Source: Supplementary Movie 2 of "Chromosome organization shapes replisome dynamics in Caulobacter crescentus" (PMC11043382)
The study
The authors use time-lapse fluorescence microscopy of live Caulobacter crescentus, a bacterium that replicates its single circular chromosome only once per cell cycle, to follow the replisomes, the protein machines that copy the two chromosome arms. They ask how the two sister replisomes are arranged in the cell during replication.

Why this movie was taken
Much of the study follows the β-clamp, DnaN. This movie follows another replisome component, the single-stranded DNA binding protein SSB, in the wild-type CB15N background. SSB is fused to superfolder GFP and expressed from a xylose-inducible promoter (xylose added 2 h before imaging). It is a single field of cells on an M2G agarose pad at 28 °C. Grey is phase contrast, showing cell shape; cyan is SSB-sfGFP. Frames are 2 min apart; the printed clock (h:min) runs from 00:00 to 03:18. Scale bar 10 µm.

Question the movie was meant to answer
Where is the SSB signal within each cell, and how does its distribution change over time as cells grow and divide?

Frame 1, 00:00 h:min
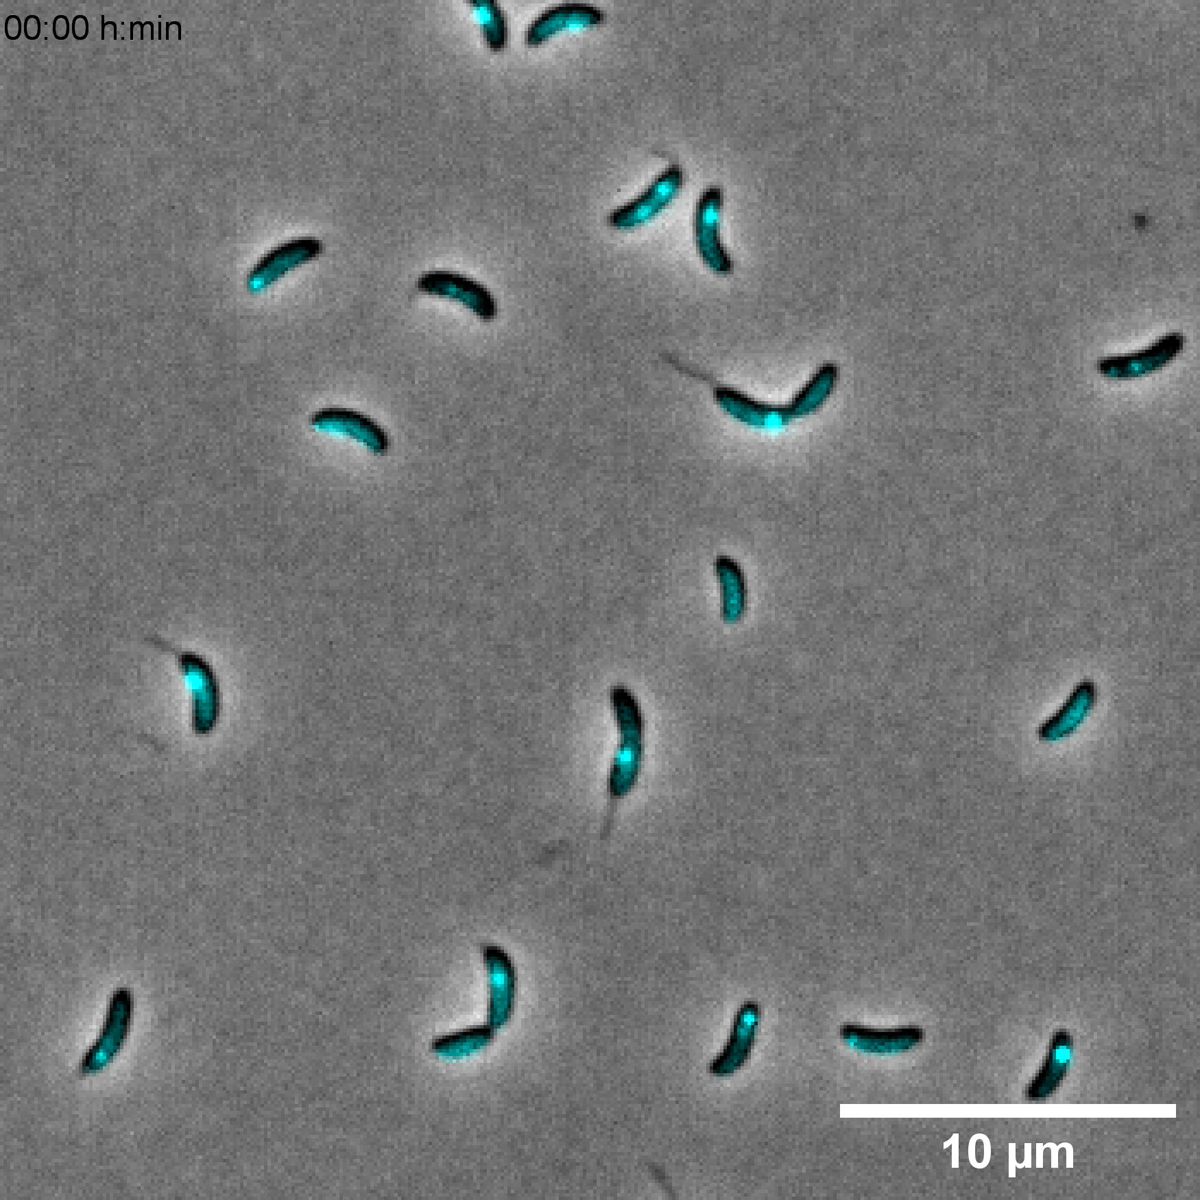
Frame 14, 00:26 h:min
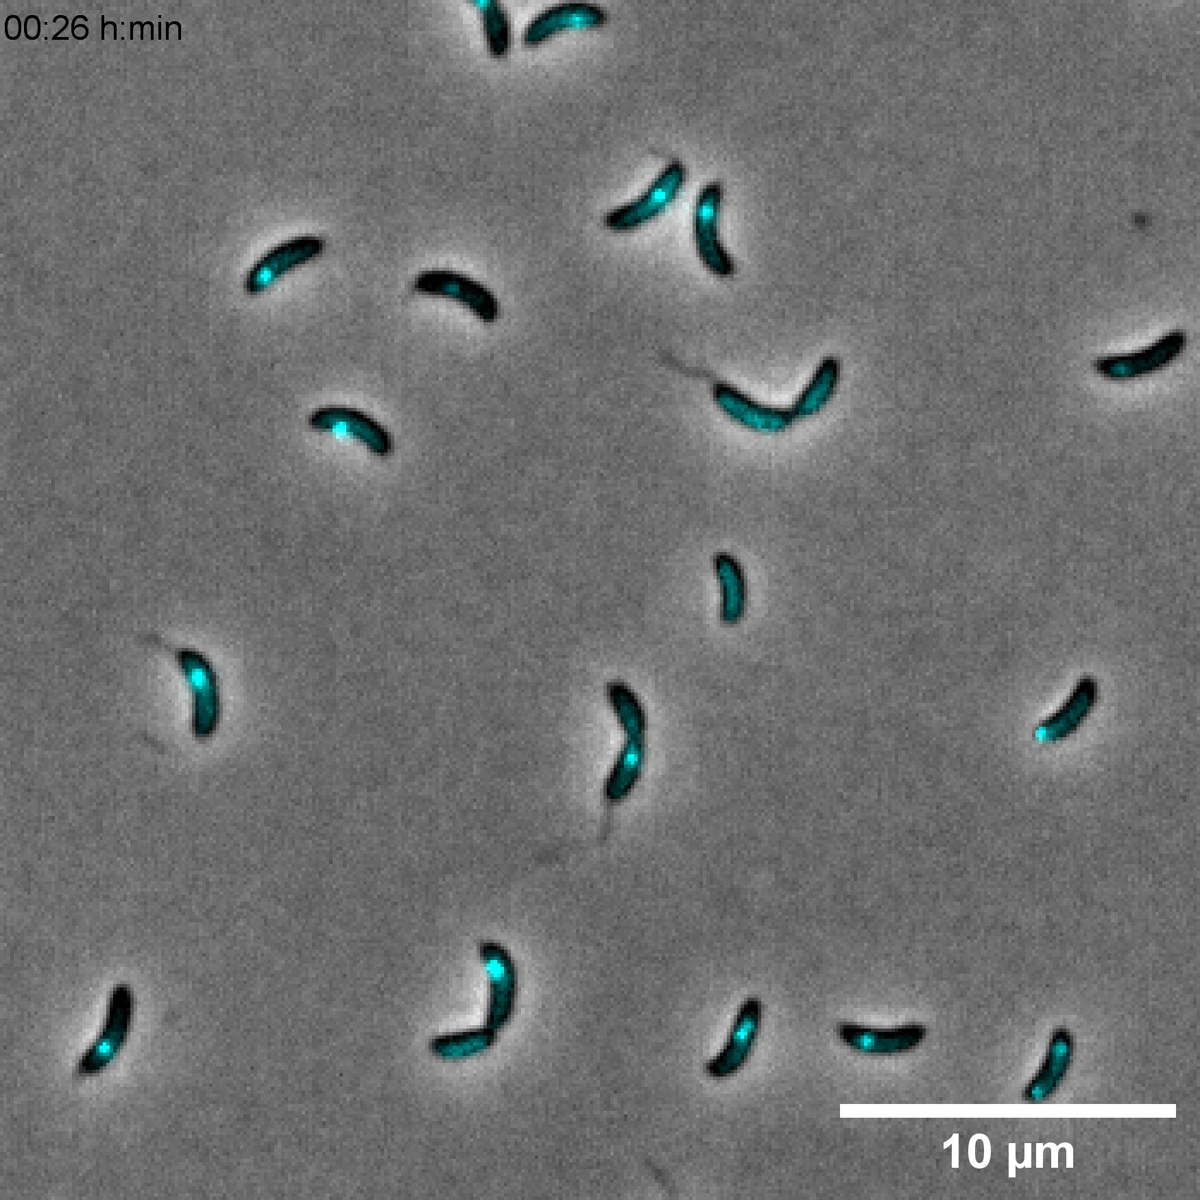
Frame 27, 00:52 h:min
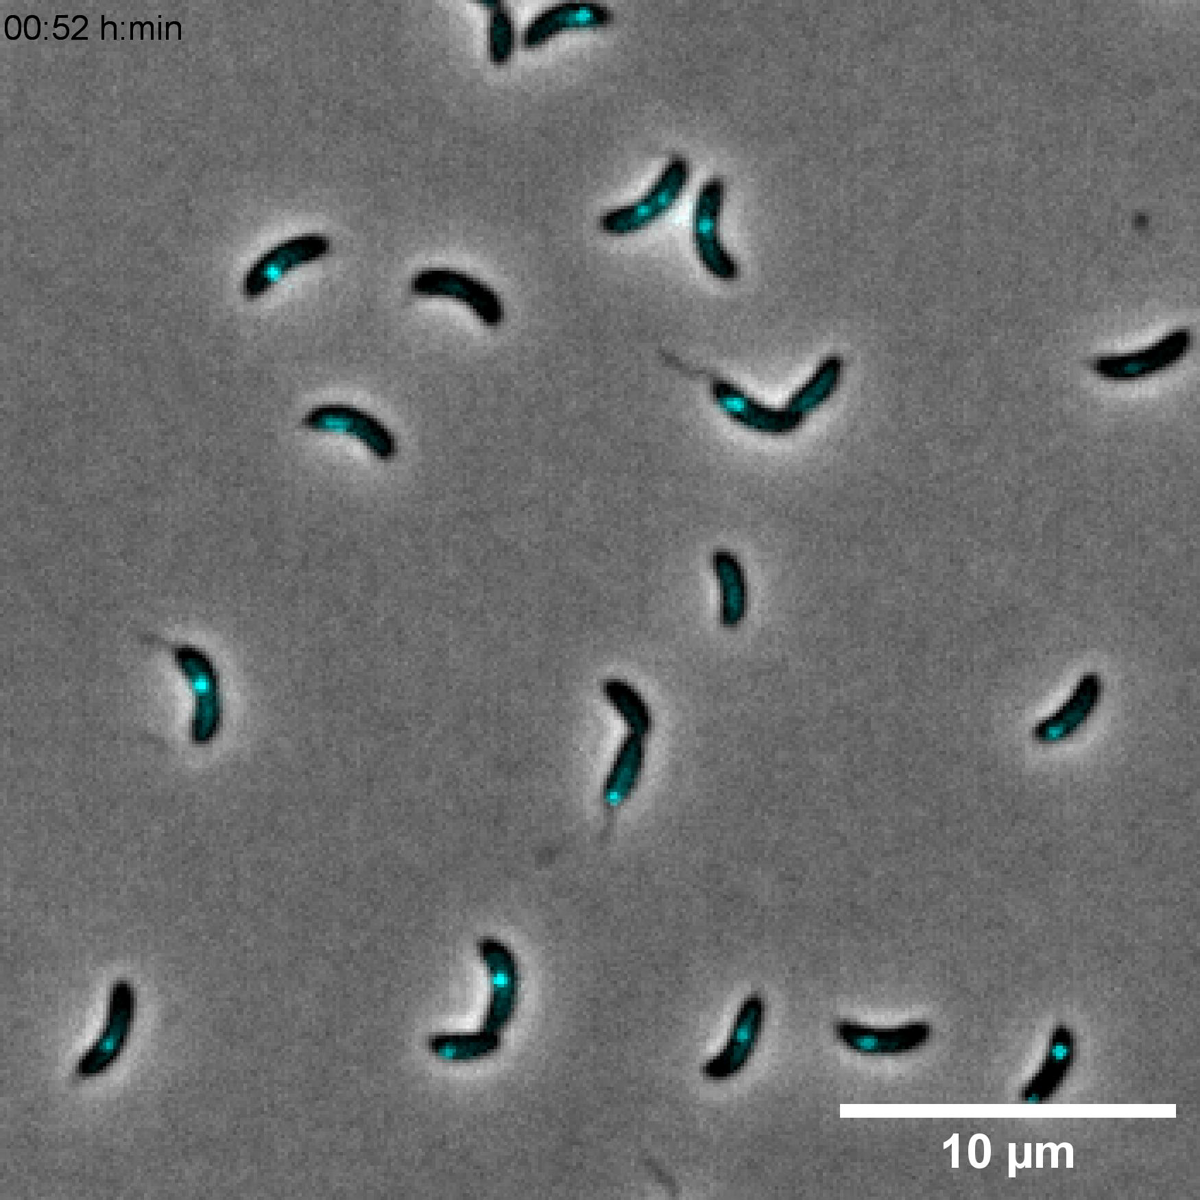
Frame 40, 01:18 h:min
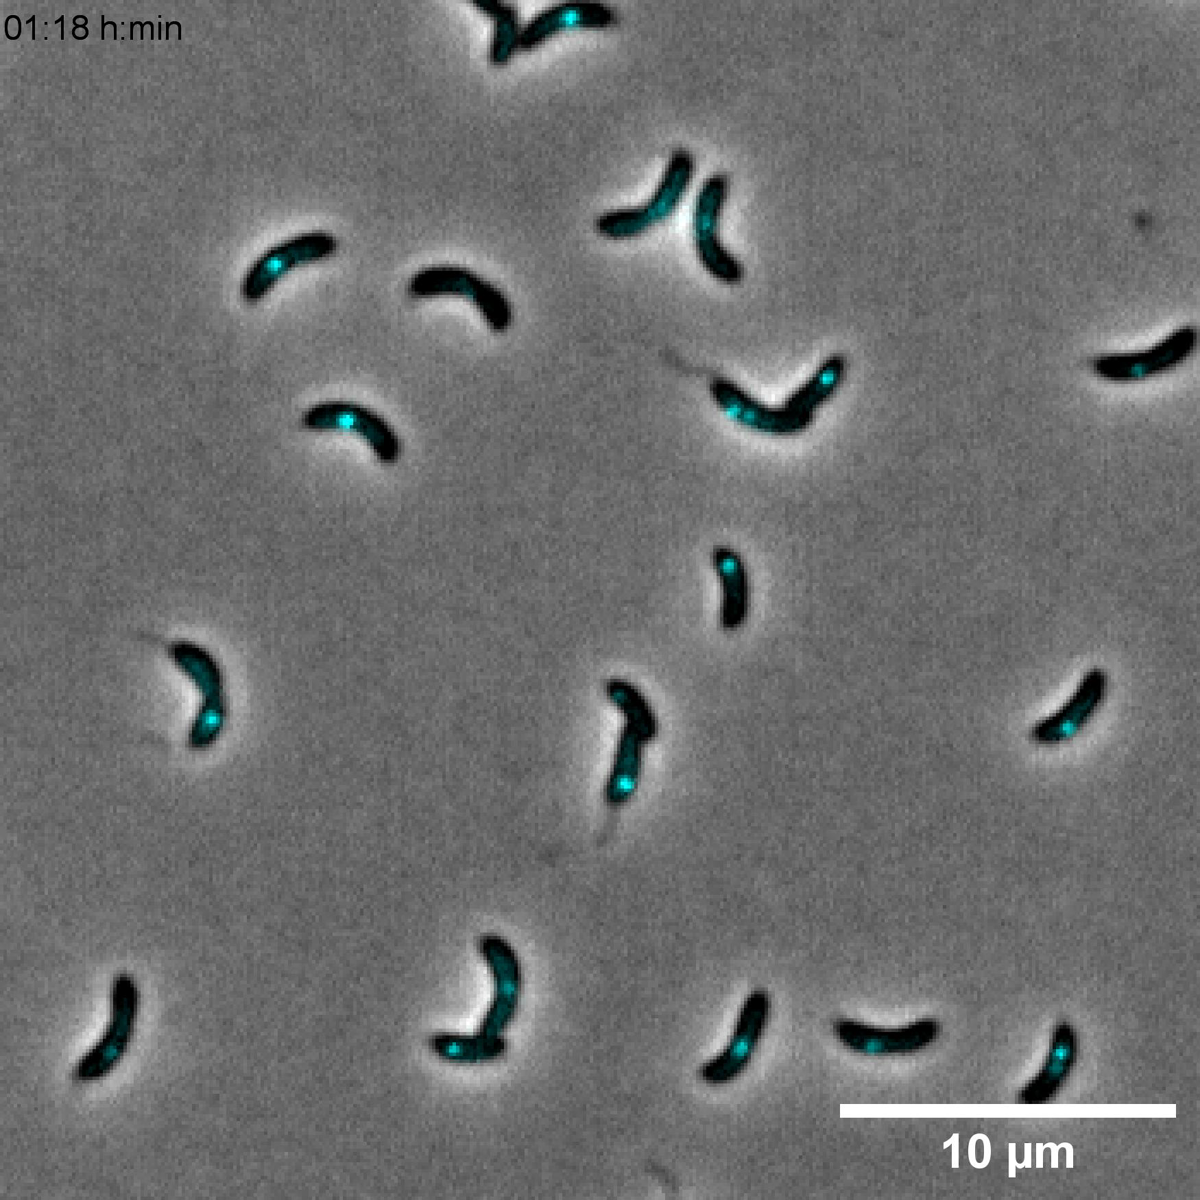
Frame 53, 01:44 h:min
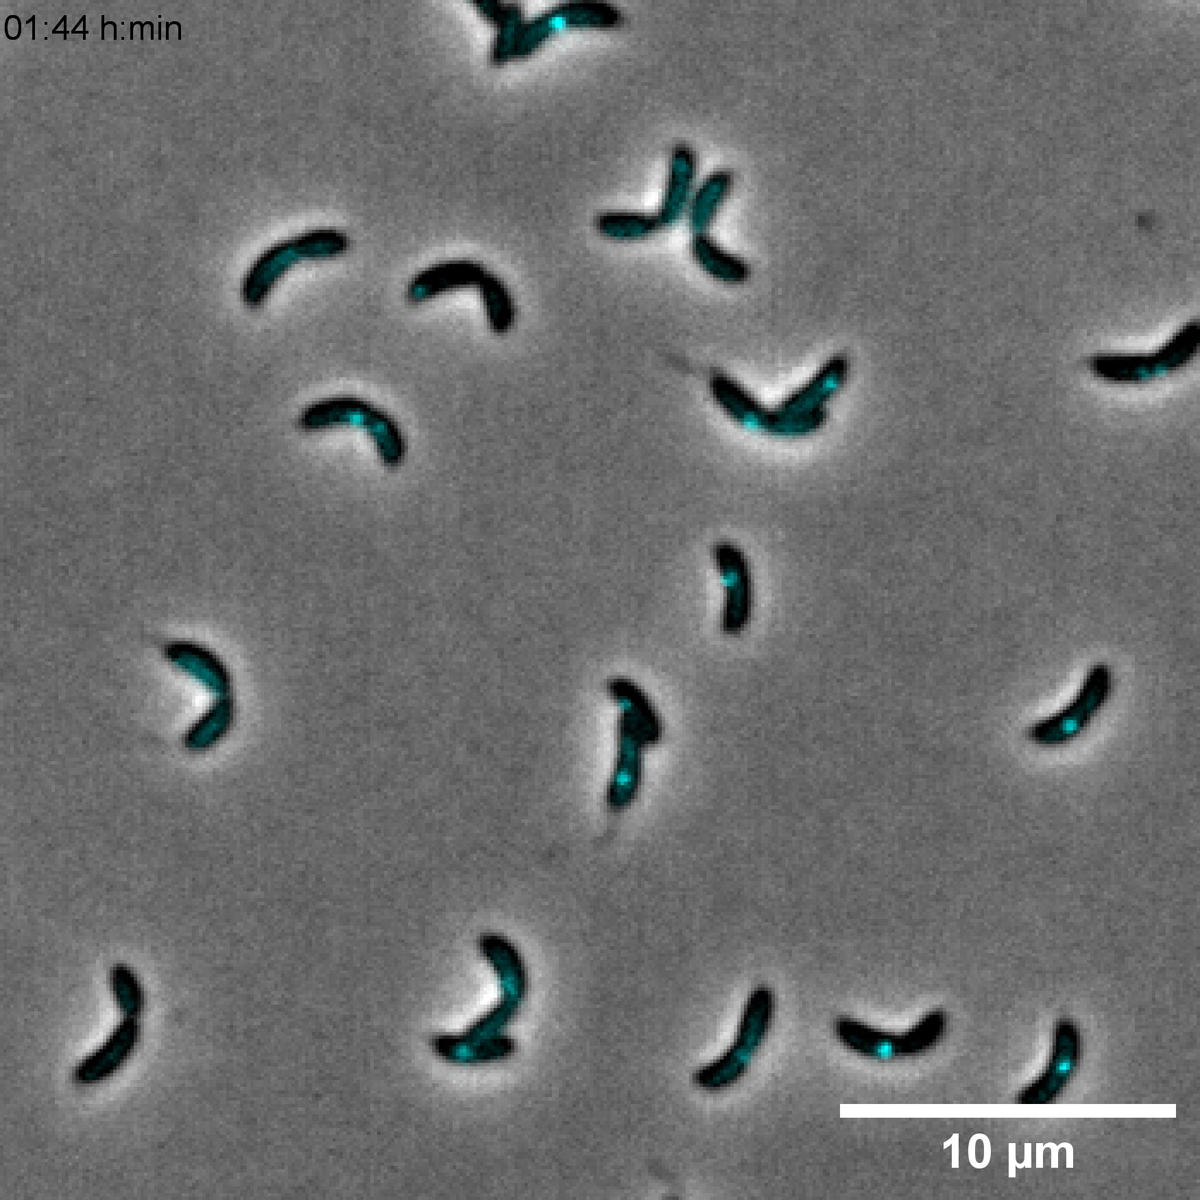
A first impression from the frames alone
SSB gathers into one bright focus shortly before it disperses. Seen: several cells show a compact, bright focus in the last minutes before signal becomes diffuse, in some after scattered or weak foci. In the central stalked cell at 00:16 the cytoplasm of both halves goes dark while the focus holds nearly all visible SSB. Inference: single-stranded DNA may rise transiently late in replication, from slowed or uncoupled forks, or the two forks may be meeting and pooling their SSB. Simple completion predicts a steady or falling focus, so a late flare would be a distinct stage.

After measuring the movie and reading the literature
No regular late SSB gathering in wild type
Some Caulobacter cells end chromosome copying with one bright spot of single-stranded DNA binding protein, but 13 aligned wild-type cells show no average rise beforehand, while two of 16 traced wild-type fields show near-total collapse of the visible protein into one spot at other times.

What could not be tested comes first. No movie pairs SSB with a marker of exposed DNA or damage, and only clipped display frames are available. Causes below are therefore inferred.

SSB coats single-stranded DNA, so the share held in a focus is a rough gauge of exposed DNA. The reader saw it flare before the focus vanished and proposed a distinct late stage.

Of the six cells named, two (C and G) clearly rise in their last 6 min. H and A barely change, the V cell is bright from the start, and the central cell falls slightly. The central cell's striking moment, when both halves go dark, is real: the cytoplasm drops several-fold while total signal is kept. But it ends at frame 11 and the focus lasts until frame 19, so it is not the final act.

Aligned to focus loss, 13 wild-type cells show no rise: 6 of 13 positive, p=0.95, and no excess over their own earlier windows (p=0.60). The loss itself is obvious in the same traces. Saturated foci could conceal a modest rise. DnaN shows none in 10 cells. The strain flip1-5, whose forks usually separate, does show one, in 11 of 14 cells, above its own earlier windows.

The simplest account is that where forks have split, they meet again before disassembly. The source paper reports that order for DnaN and shows split flip1-5 SSB tracks. I did not verify merging cell by cell. Elsewhere flicker suffices: in all 16 wild-type regions the focus brightens as the cytoplasm dims and back again. A general late surge in wild type is not supported.

A smaller finding remains. In 2 of 16 wild-type regions, almost all visible SSB is drawn into one focus and later partly released, away from both start and end: the central cell for about 6 min, and cell O for about 24 min. O is dim, so black clipping exaggerates its emptiness. A flip1-5 cell does something similar, but its totals are noisy and replication start can look alike (DnaN 3 of 10). Exposed DNA, SSB condensation, or a scarce tagged pool could each explain it.

The nearest opened work is PMC8102061: SSB foci in non-replicating Caulobacter after damage. PMC13175387 calls large SSB clusters rare in undamaged E. coli. What is left as new is two undamaged wild-type examples of near-total, reversible capture. Raw unclipped data with a RecA or DnaN partner would decide.

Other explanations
Late single-stranded DNA rise in every wild-type cell: about 0.10. For: C, G. Against: 6 of 13, p=0.95.
Late fork meeting pools SSB in cells with split forks: about 0.55 as the cause of C and of the flip1-5 rise. For: order in C, flip1-5, paper's DnaN text. Against: untested cell by cell; G; DnaN bound fraction does not rise (though pooling need not raise it).
Extra single-stranded DNA in flip1-5 only: about 0.2; no marker to test.
Focus or lamp change: under 0.05 for I (total kept, most neighbours unaffected), but not excluded for smaller Movie 5 changes, where cell d's total varies 0.55-1.43 and peak and cytoplasm are anticorrelated in only 5 of 19 ROIs.
Display clipping: exaggerates darkness, especially in dim cell O (cytoplasm only about 14-18 levels before its collapse).
SSB condensation, or a small induced SSB pool making modest binding look total: together about 0.4 for the collapses; field total changed 20 to 10 to 41 during the movie. Untested.
Replication start: explains flip1-5 a, perhaps s and d. DnaN shows the same rule in 3 of 10 cells, all soon after focus onset. It does not fit I or O.

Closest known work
PMC11043382 (source, opened) is nearest for the late gathering: merge then disassemble, shown for DnaN. Left over: the bound-fraction measurement, flat in wild type, raised in flip1-5.
PMC8102061 (opened, passages) is nearest for the collapses: SSB-YFP foci in non-replicating Caulobacter after mitomycin C or UV, from excision-repair gaps; half of SSB foci lack DnaN. Differs: damage added, and no minute-scale capture of nearly all SSB in the passages read.
PMC13175387 (opened, passages): large SSB clusters after UV in E. coli, 'relatively rare' without damage.
PMC11947617, PMC12143593 (abstracts only): SSB condensation. PMC6486552 (abstract only): SSB recycling.
Left as new: undamaged, reversible near-total collapse in 2 of 16 wild-type ROIs.

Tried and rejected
First ROI set misplaced by the panel title offset, redone. An early statement that focus and cytoplasm trade in all ROIs used a focus sum that subtracts cytoplasm, so it was partly built in; redone with independent pixels, it holds in 16/16 wild-type but only 5/19 flip1-5 ROIs. Burst rule: 10 hits in 9 of 35 ROIs (2 of 16 wild-type, 7 of 19 flip1-5). The rule requires total above 0.7, so 'total kept' is partly selected; without that and the fraction condition it gives 11 ROIs, including two hits with total 0.33 and 0.62 that look like dimming. Of 10 hits, one (O_f 74-76) ends at dispersal. Most flip1-5 hits are two frames long and not relied on. DnaN intensity came from inverting the inferno overlay, which is approximate. DnaN final against mid -0.058, 3/10, p=0.08. Mean rank of the final window: wild type 0.38, flip1-5 0.67. Final cytoplasm tests were not significant in either SSB strain (p 0.09-1.0).

